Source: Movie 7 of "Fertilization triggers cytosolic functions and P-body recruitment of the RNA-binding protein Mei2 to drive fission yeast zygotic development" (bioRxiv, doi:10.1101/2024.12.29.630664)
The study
The authors film fission yeast (Schizosaccharomyces pombe) gametes mating and developing as zygotes, and test what Mei2 does in the nucleus and in the cytosol by adding nuclear localization (NLS) or nuclear export (NES) signals.

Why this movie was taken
It compares a live reporter for the long form of the non-coding RNA meiRNA across mei2 genotypes. PP7-GFP (green) is made throughout the cell and binds PP7 stem loops placed in the gene so that only the long transcript contains them; binding is designed to concentrate GFP at the transcription site. Left: untagged wild-type mei2 (top) and mei2 deletion (below), each brightfield and green. Right, top to bottom: Mei2 with two NLS, two NES, or one NES and one NLS, fused to 3mCherry (magenta); each brightfield, green, magenta. Cells are on nitrogen-free medium at about 25°C. The clock runs from 00:00 to 17:30 (hr:min). The movie pauses at times to show enlarged, re-contrasted insets. Scale bars 2 µm.

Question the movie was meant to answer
Does the distribution of the green reporter or of tagged Mei2 change during mating and afterwards, when and in which cells, and does this differ between genotypes?

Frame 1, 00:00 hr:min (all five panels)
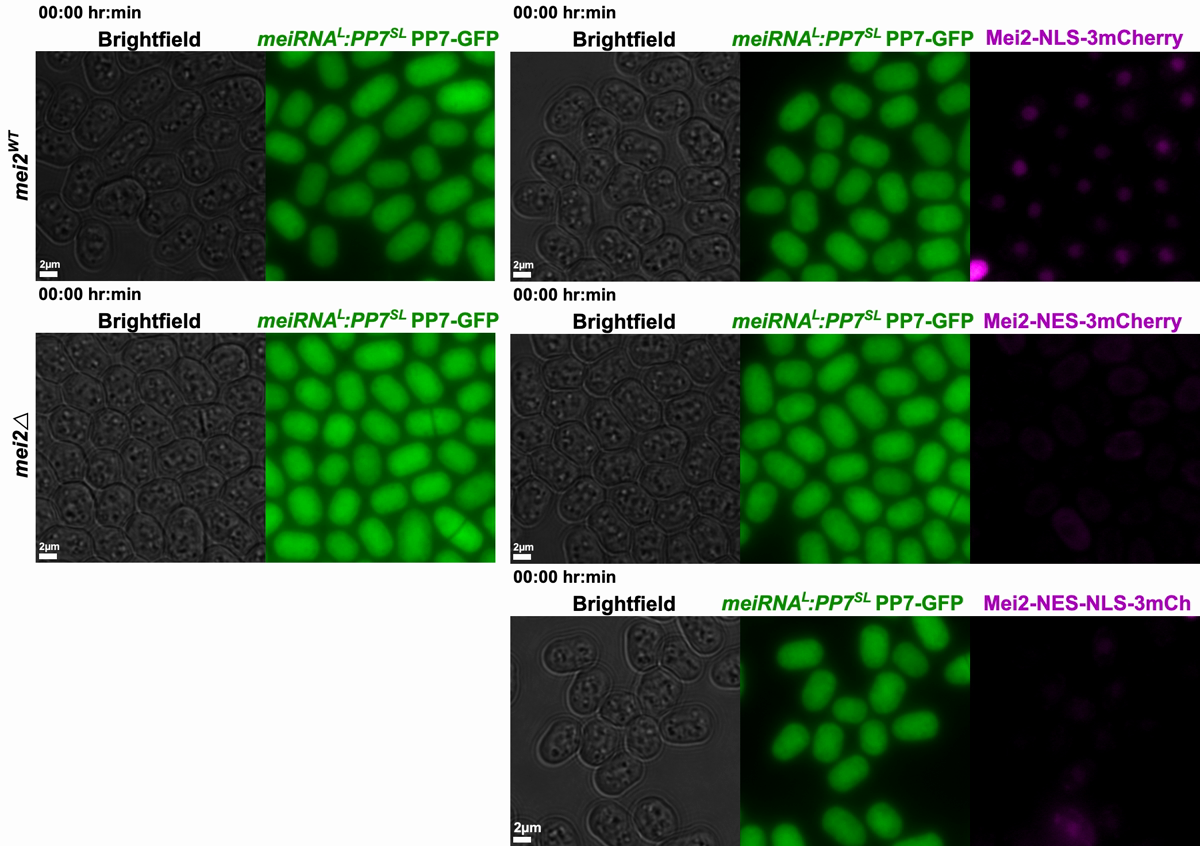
These are nitrogen-starved fission yeast gametes, still mostly separate, short, stubby cells. A few septa in the mei2 deletion and NES panels show that some cells are only now finishing their last division. In this species, starved partners of opposite mating type fuse, their nuclei merge, and the zygote normally goes through meiosis and forms spores. Other work shows that Pat1 kinase restrains Mei2 in haploid cells until zygotes make the inhibitor Mei3. Mei2 also gathers with meiRNA in a dot at the RNA's own gene, sme2, which suppresses Mmi1, a factor that otherwise eliminates meiotic transcripts (PMC4077057). The experiment asks whether producing long meiRNA at its gene depends on Mei2, and in which compartment Mei2 must act.

For now, PP7-GFP fills cells of every genotype diffusely, with no focus, so no accumulation of the long transcript is detectable; low-level transcription could be hidden by the unbound reporter. The targeting signals already sort Mei2: the NLS form sits in one round nucleus per cell, while the much fainter NES form fills the cytosol and leaves the nucleus dark in several cells. Mei2-NES-NLS is barely detectable, with only hints of nuclear signal. One very bright cell at the edge of the NLS panel is an outlier, possibly a dying cell or an early zygote.

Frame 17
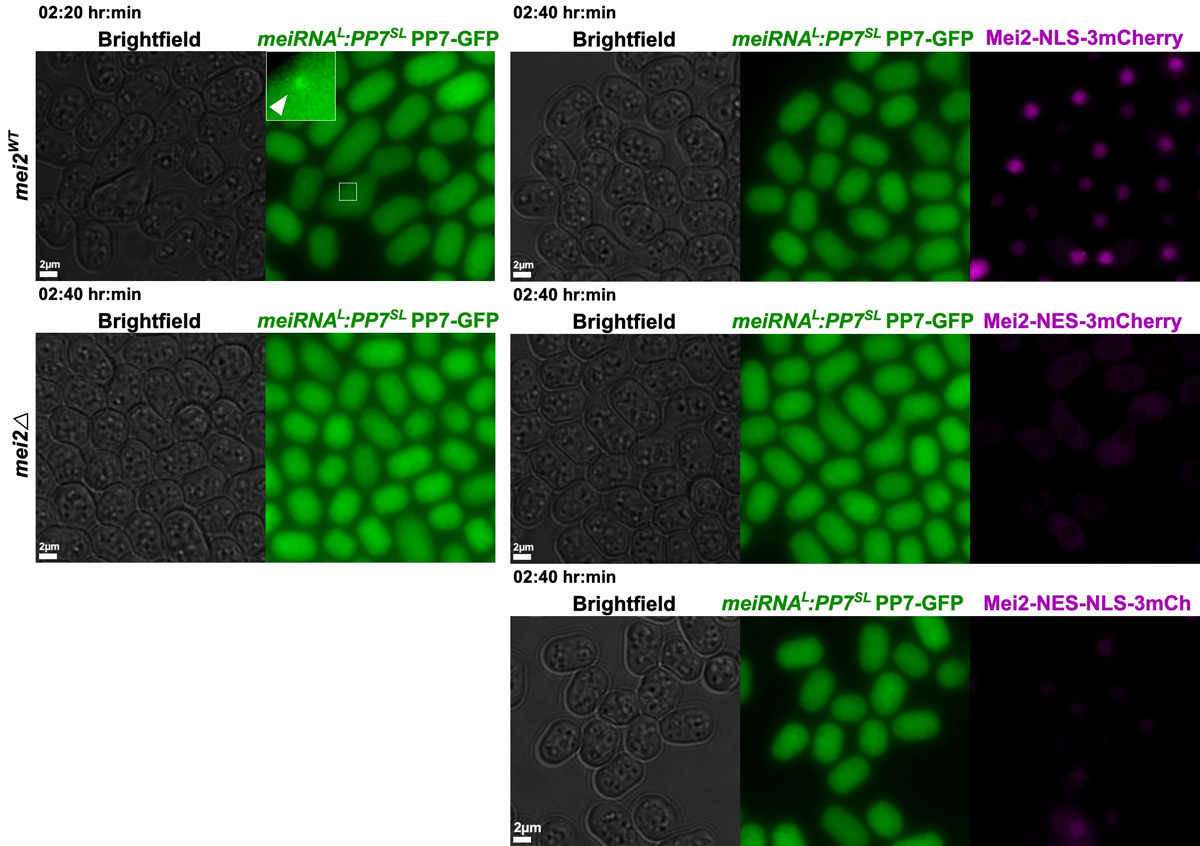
One wild-type cell has begun concentrating PP7-GFP at a single point as it mates, consistent with long meiRNA being made and held at sme2. The host, already large and angular, pushes a pointed projection toward a smaller neighbour between about 01:40 and 02:00. By 02:20 PP7-GFP seems to bridge their contact and both cells have dimmed, so they are probably fusing or just fused. The focus is faint and clear only in the enlarged inset. No focus is evident in the other genotypes, but this is too early, and too dependent on enlargement, to call a difference.

Meanwhile the gametes are raising Mei2, as expected for a gene induced by starvation: a typical Mei2-NLS nucleus doubles in brightness. Two nuclei in adjoining cells close from about 6 to 3 µm apart between 02:10 and 02:40, suggesting fused partners on the way to karyogamy. Faint Mei2-NLS also appears in the cytosol of both partners but not of unmated neighbours, so fusion may shift some Mei2 out of the nucleus despite its two NLS. Mei2-NES strengthens in the cytosol, still leaving nuclei dark, and one pair has joined by a narrow neck. Mei2-NES-NLS remains very weak, with slightly clearer nuclear spots. In the mei2 deletion, the septated cells have separated, so their last division is complete.

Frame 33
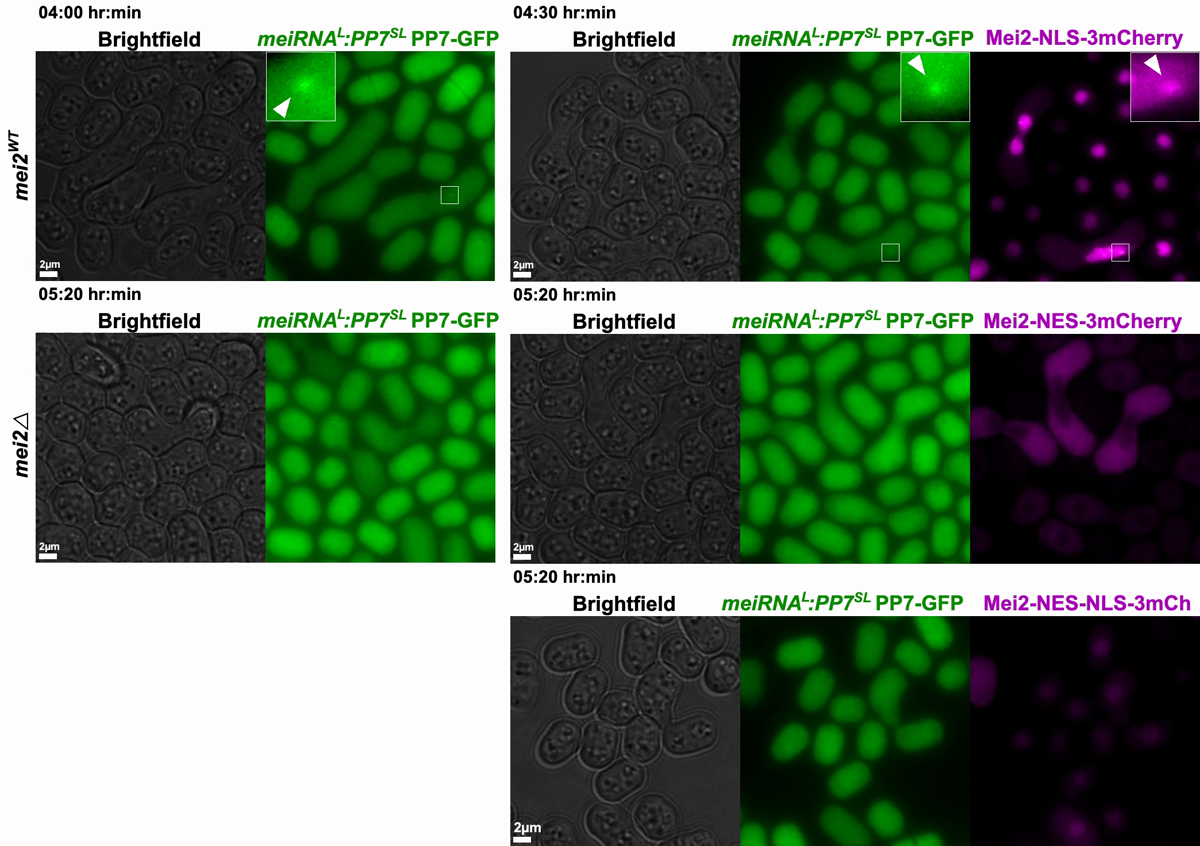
In both wild-type and Mei2-NLS zygotes, long meiRNA now appears to be held at a point in the nucleus. In the NLS panel, the two neighbouring nuclei met and merged by about 03:20 into one brighter, stretched nucleus that shifts along the zygote. This confirms karyogamy and suggests horsetail movement, the dynein-driven nuclear oscillation of meiotic prophase. The enlarged inset shows a PP7-GFP focus in the same place as a Mei2-NLS dot, as expected if Mei2 gathers with meiRNA at sme2. A pair at the edge of the field merges its nuclei by about 03:50, and a second fully visible pair brings its nuclei together by 04:30. Each fused pair also gains cytosolic Mei2. In the wild type, a long, bent zygote shows another focus.

Mei2-NES rises sharply in the cytosol of fused, dumbbell-shaped pairs but not in unmated neighbours, so fusion probably boosts Mei2 production. The dark nuclei, which still exclude Mei2, meet at the neck and become one in two of these pairs, so karyogamy does not need abundant nuclear Mei2. No focus is evident with NES, the weak but rising, mainly nuclear NES-NLS, or the deletion. This favours a nuclear role for Mei2, though foci are faint without enlargement and NES-NLS and deletion zygotes are few.

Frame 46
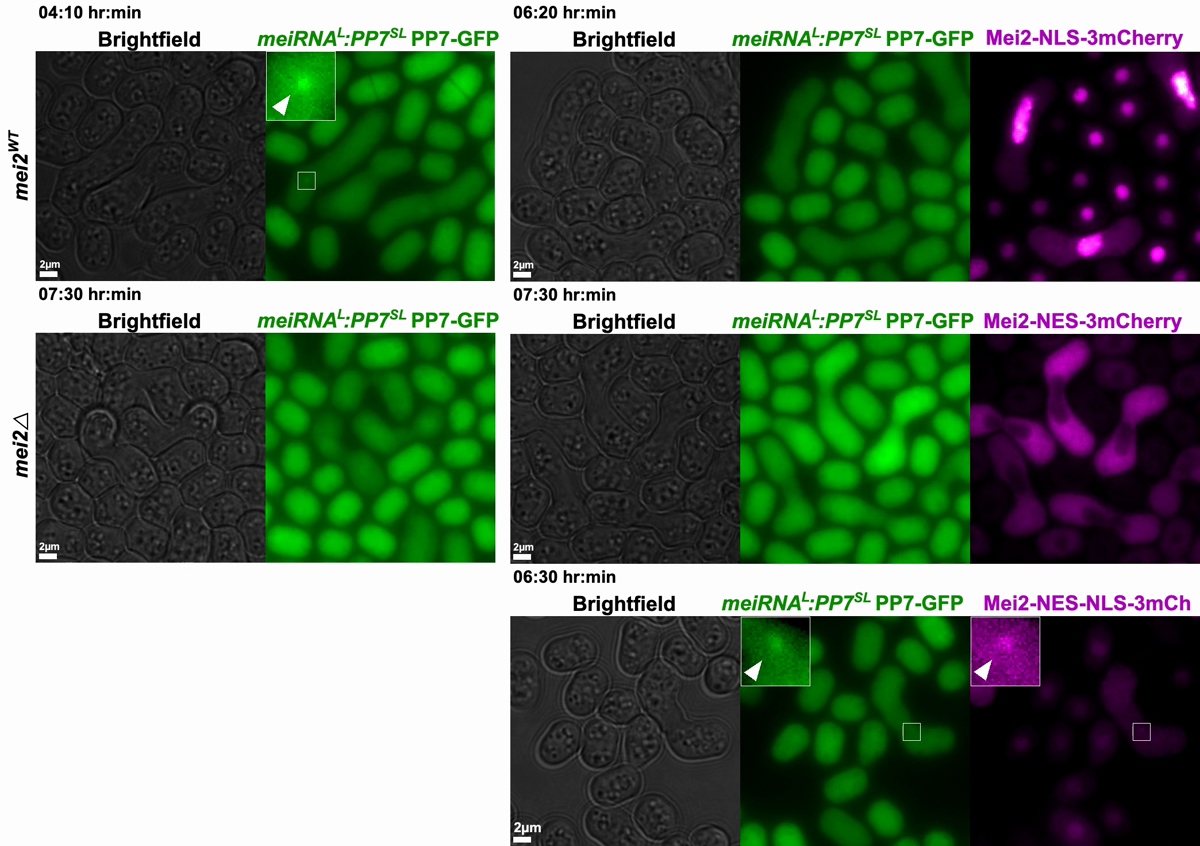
Nuclear access now looks like what Mei2 needs for long meiRNA to be held at its gene. In the Mei2-NES-NLS panel, a pair has become a long, bent zygote in which Mei2 fills the cell more strongly than in its neighbours. Enlargement at 06:30 shows a faint PP7-GFP focus matching a Mei2 dot. Adding an NLS thus probably rescues what NES alone prevents, though this is one zygote.

Two further Mei2-NES pairs raise cytosolic Mei2 around fusion, supporting the induction proposed earlier. Sharper dark zones near the necks fit nuclei excluding Mei2. One pair keeps a dark zone on each side of a very narrow neck, so its nuclei may not have met. Neither these zygotes nor the deletion shows a focus despite over two more hours. A deletion cell that had been losing PP7-GFP collapses by 05:50, apparently by lysis; whether it had mated is not resolved.

In the first Mei2-NLS zygote, the stretched nucleus travels, then becomes compact near the middle, perhaps as horsetail movement ends. The second pair's nuclei merge and later elongate, apparently entering that phase. The wild type gains a focus in the zygote formed by another pair that had joined shortly before, but only ten minutes have passed there.

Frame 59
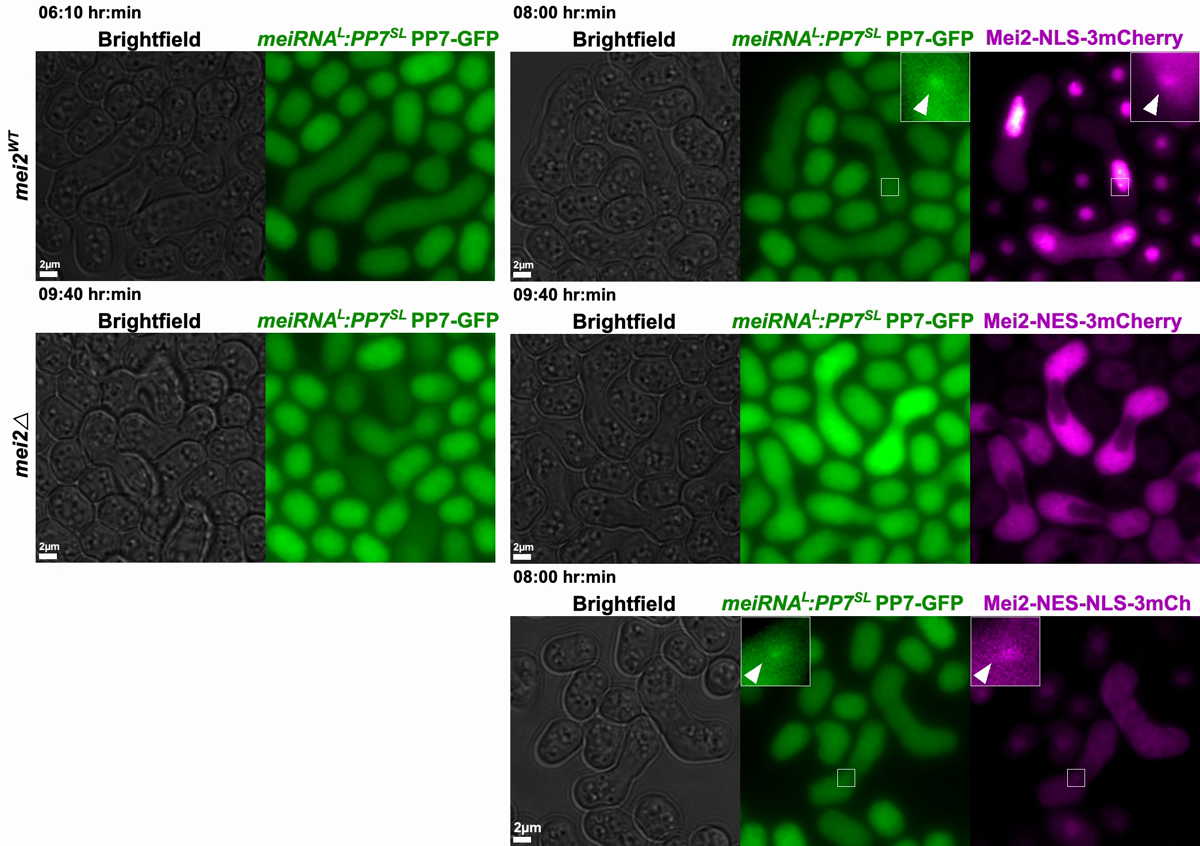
One Mei2-NLS zygote has now divided its nucleus, probably through meiosis I. The merged nucleus that had become compact near its middle splits at about 07:20 into two masses, briefly linked by a thin bridge, that sit at opposite ends. This supports the earlier reading that horsetail movement was ending. Its cytosolic Mei2 has climbed steadily since fusion. The second zygote's nucleus keeps shifting and then shortens without dividing. A third pair brings its nuclei together and merges them within about half an hour. Its enlarged nucleus then shows a PP7-GFP focus over a Mei2 dot at 08:00, so long meiRNA is held at sme2 soon after this karyogamy.

A second Mei2-NES-NLS pair fuses, raises Mei2 and shows faint matching foci at 08:00, strengthening the rescue by the NLS. Its first zygote now has still more Mei2 throughout the cell.

Mei2-NES zygotes accumulate more cytosolic Mei2, but their nuclei stay undivided beside the necks. With no division or focus, they seem stalled before the meiotic divisions, as cells lacking meiRNA are (PMC6789587); S phase cannot be judged here. Their PP7-GFP also rises more than in unmated neighbours, so a weak focus would be harder to see. The deletion shows no focus either. No wild-type focus is enlarged now, so its persistence is unknown.

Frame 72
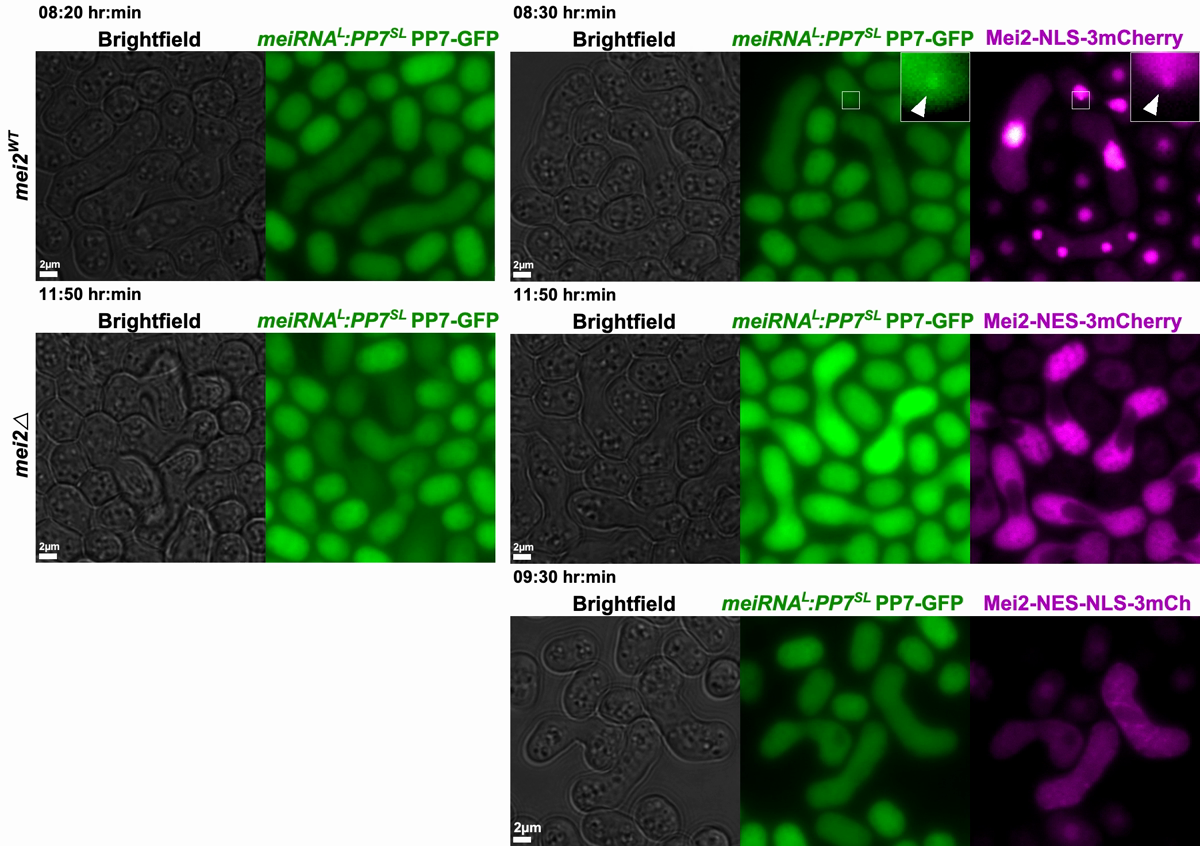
Meiosis continues where Mei2 reaches the nucleus. In the first Mei2-NLS zygote, the two end masses become four small nuclei in a row between 08:00 and 08:10, which shows that it has gone through meiosis II and confirms that the earlier split was meiosis I. Its diffuse Mei2 falls by over a third in the next 20 minutes. The second zygote's nucleus rounds up near the middle, probably ending horsetail movement as the first did. A new pair, whose two nuclei are still apart, shows a faint PP7-GFP focus over a Mei2 dot in one of them at 08:30. Long meiRNA can therefore be held before karyogamy; another movie of this study shows Mei2 dots even in gametes that cannot fuse.

A third Mei2-NES-NLS pair fuses, and its Mei2 spreads through the joined cells. The other two keep raising Mei2 and from about 08:50 show a dark oval near the middle, probably the merged nucleus, from which most Mei2 is now excluded.

Mei2-NES zygotes gain small dark holes in their cytosol, perhaps enlarging vacuoles, but their nuclei stay undivided and show no focus after two more hours, strengthening the stall. The deletion also shows none. Wild-type zygotes dim slightly without a visible focus, perhaps past that stage, though none is enlarged.

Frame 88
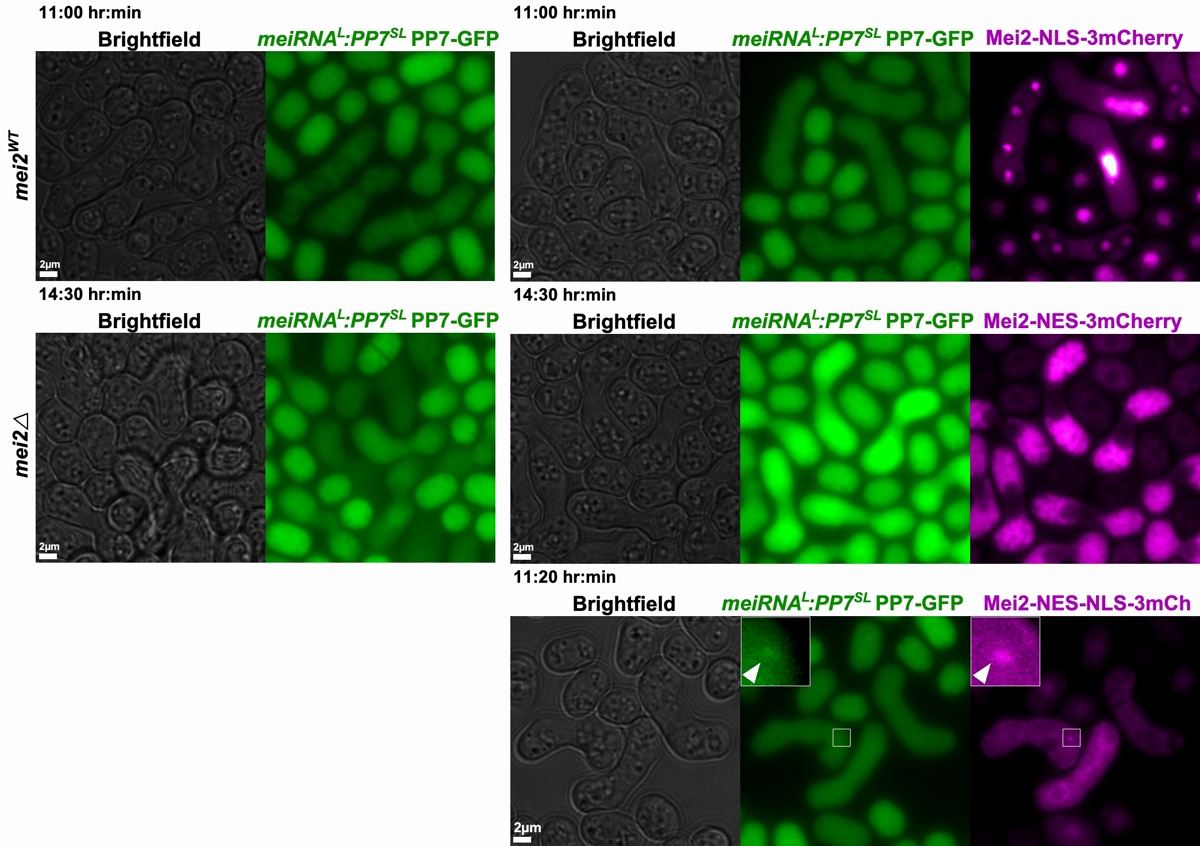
Zygotes with access of Mei2 to the nucleus keep moving through meiosis in sequence. In the second Mei2-NLS zygote, the rounded nucleus splits into two end masses at 09:20 and four small nuclei at 10:20, so the divisions are about an hour apart. The third zygote's nucleus stretches and shifts, then becomes compact, repeating the end of horsetail movement. The pair that last showed a focus merges its nuclei by 09:00, and the elongated nucleus moves back and forth. The first zygote's four nuclei dim among rounded outlines, probably forming spores. Wild-type zygotes form spores: rounded bodies appear in brightfield by about 09:40 and PP7-GFP becomes lobed around them.

The third Mei2-NES-NLS zygote shows a faint PP7-GFP focus matching a Mei2 dot at 11:20, beside an otherwise dark nucleus, a third case of rescue. In the first, the single dark nucleus becomes two dark nuclei at opposite ends by 09:40, fitting meiosis I. At 10:20 Mei2 fills them more brightly than the cytosol; four bright spots follow by 10:40, fitting meiosis II. Mei2 then falls by almost half by 11:00 while rounded dark areas appear.

Mei2-NES zygotes become more mottled, probably with vacuoles, but neither divide nor show a focus by 14:30. The deletion still shows none.

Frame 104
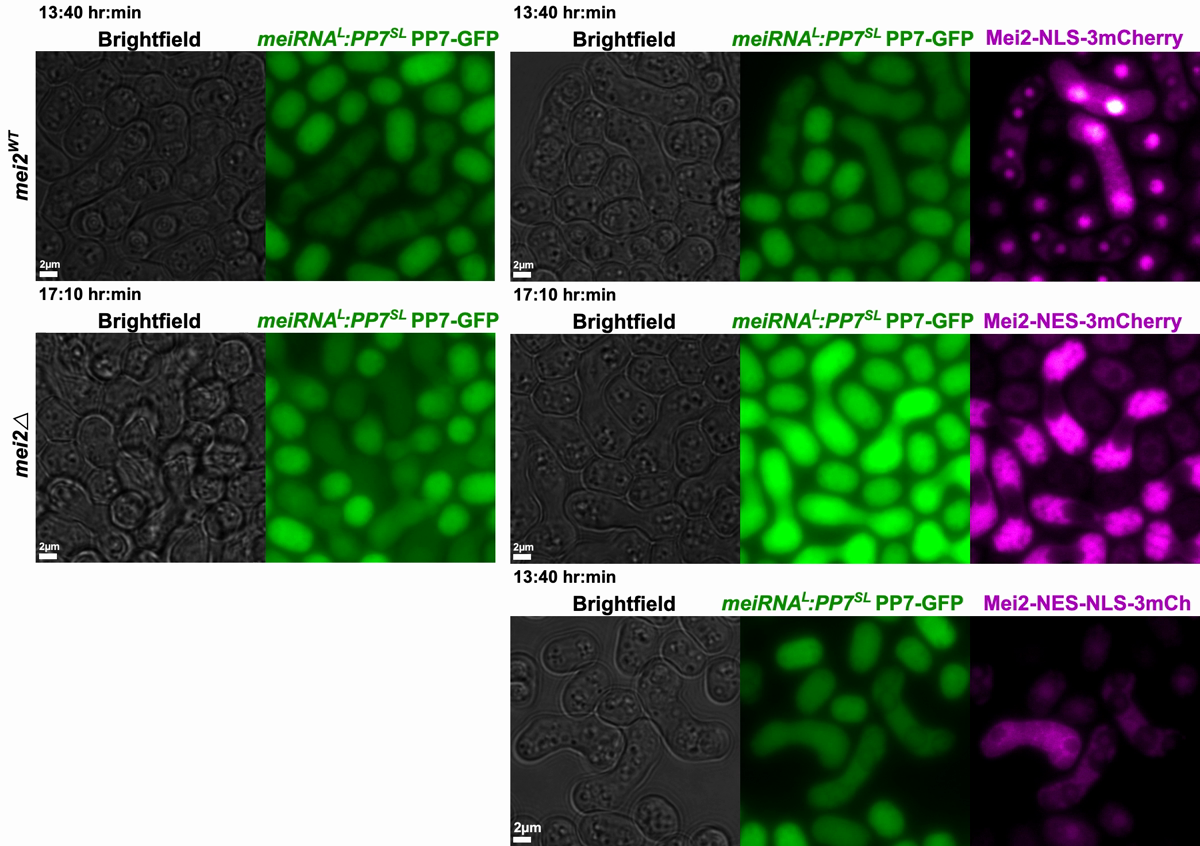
Zygotes whose Mei2 reaches the nucleus keep completing the meiotic sequence, while those with cytosolic Mei2 remain stalled. In the third Mei2-NLS zygote, the compact nucleus splits between 12:40 and 12:50 into two masses that move to opposite ends, fitting meiosis I. The younger zygote beside it sweeps its stretched nucleus to and fro, becomes compact near the middle by about 12:40, and at 13:40 shows two separate masses, so it is probably starting meiosis I too. In the second, the four nuclei dim and PP7-GFP becomes lobed along the cell, so spores are probably forming.

The second Mei2-NES-NLS zygote brightens at its ends at 12:10, shows four Mei2 spots at 12:20, loses about half its Mei2 by 12:50, then develops rounded dark areas. This repeats the first zygote's behaviour and suggests programmed Mei2 loss at or after meiosis II, with spores perhaps excluding what remains. The third, which mated later, still accumulates Mei2.

Mei2-NES zygotes retain abundant, mottled cytosolic Mei2 and undivided dark nuclei at 17:10. In the deletion, one fused pair builds a septum at its neck from about 15:40 and its lobes then separate. It thus divides without sporulating, as about a third of mei2-deletion zygotes do by mitosis in other work (PMC7815208). Neither genotype shows a focus.

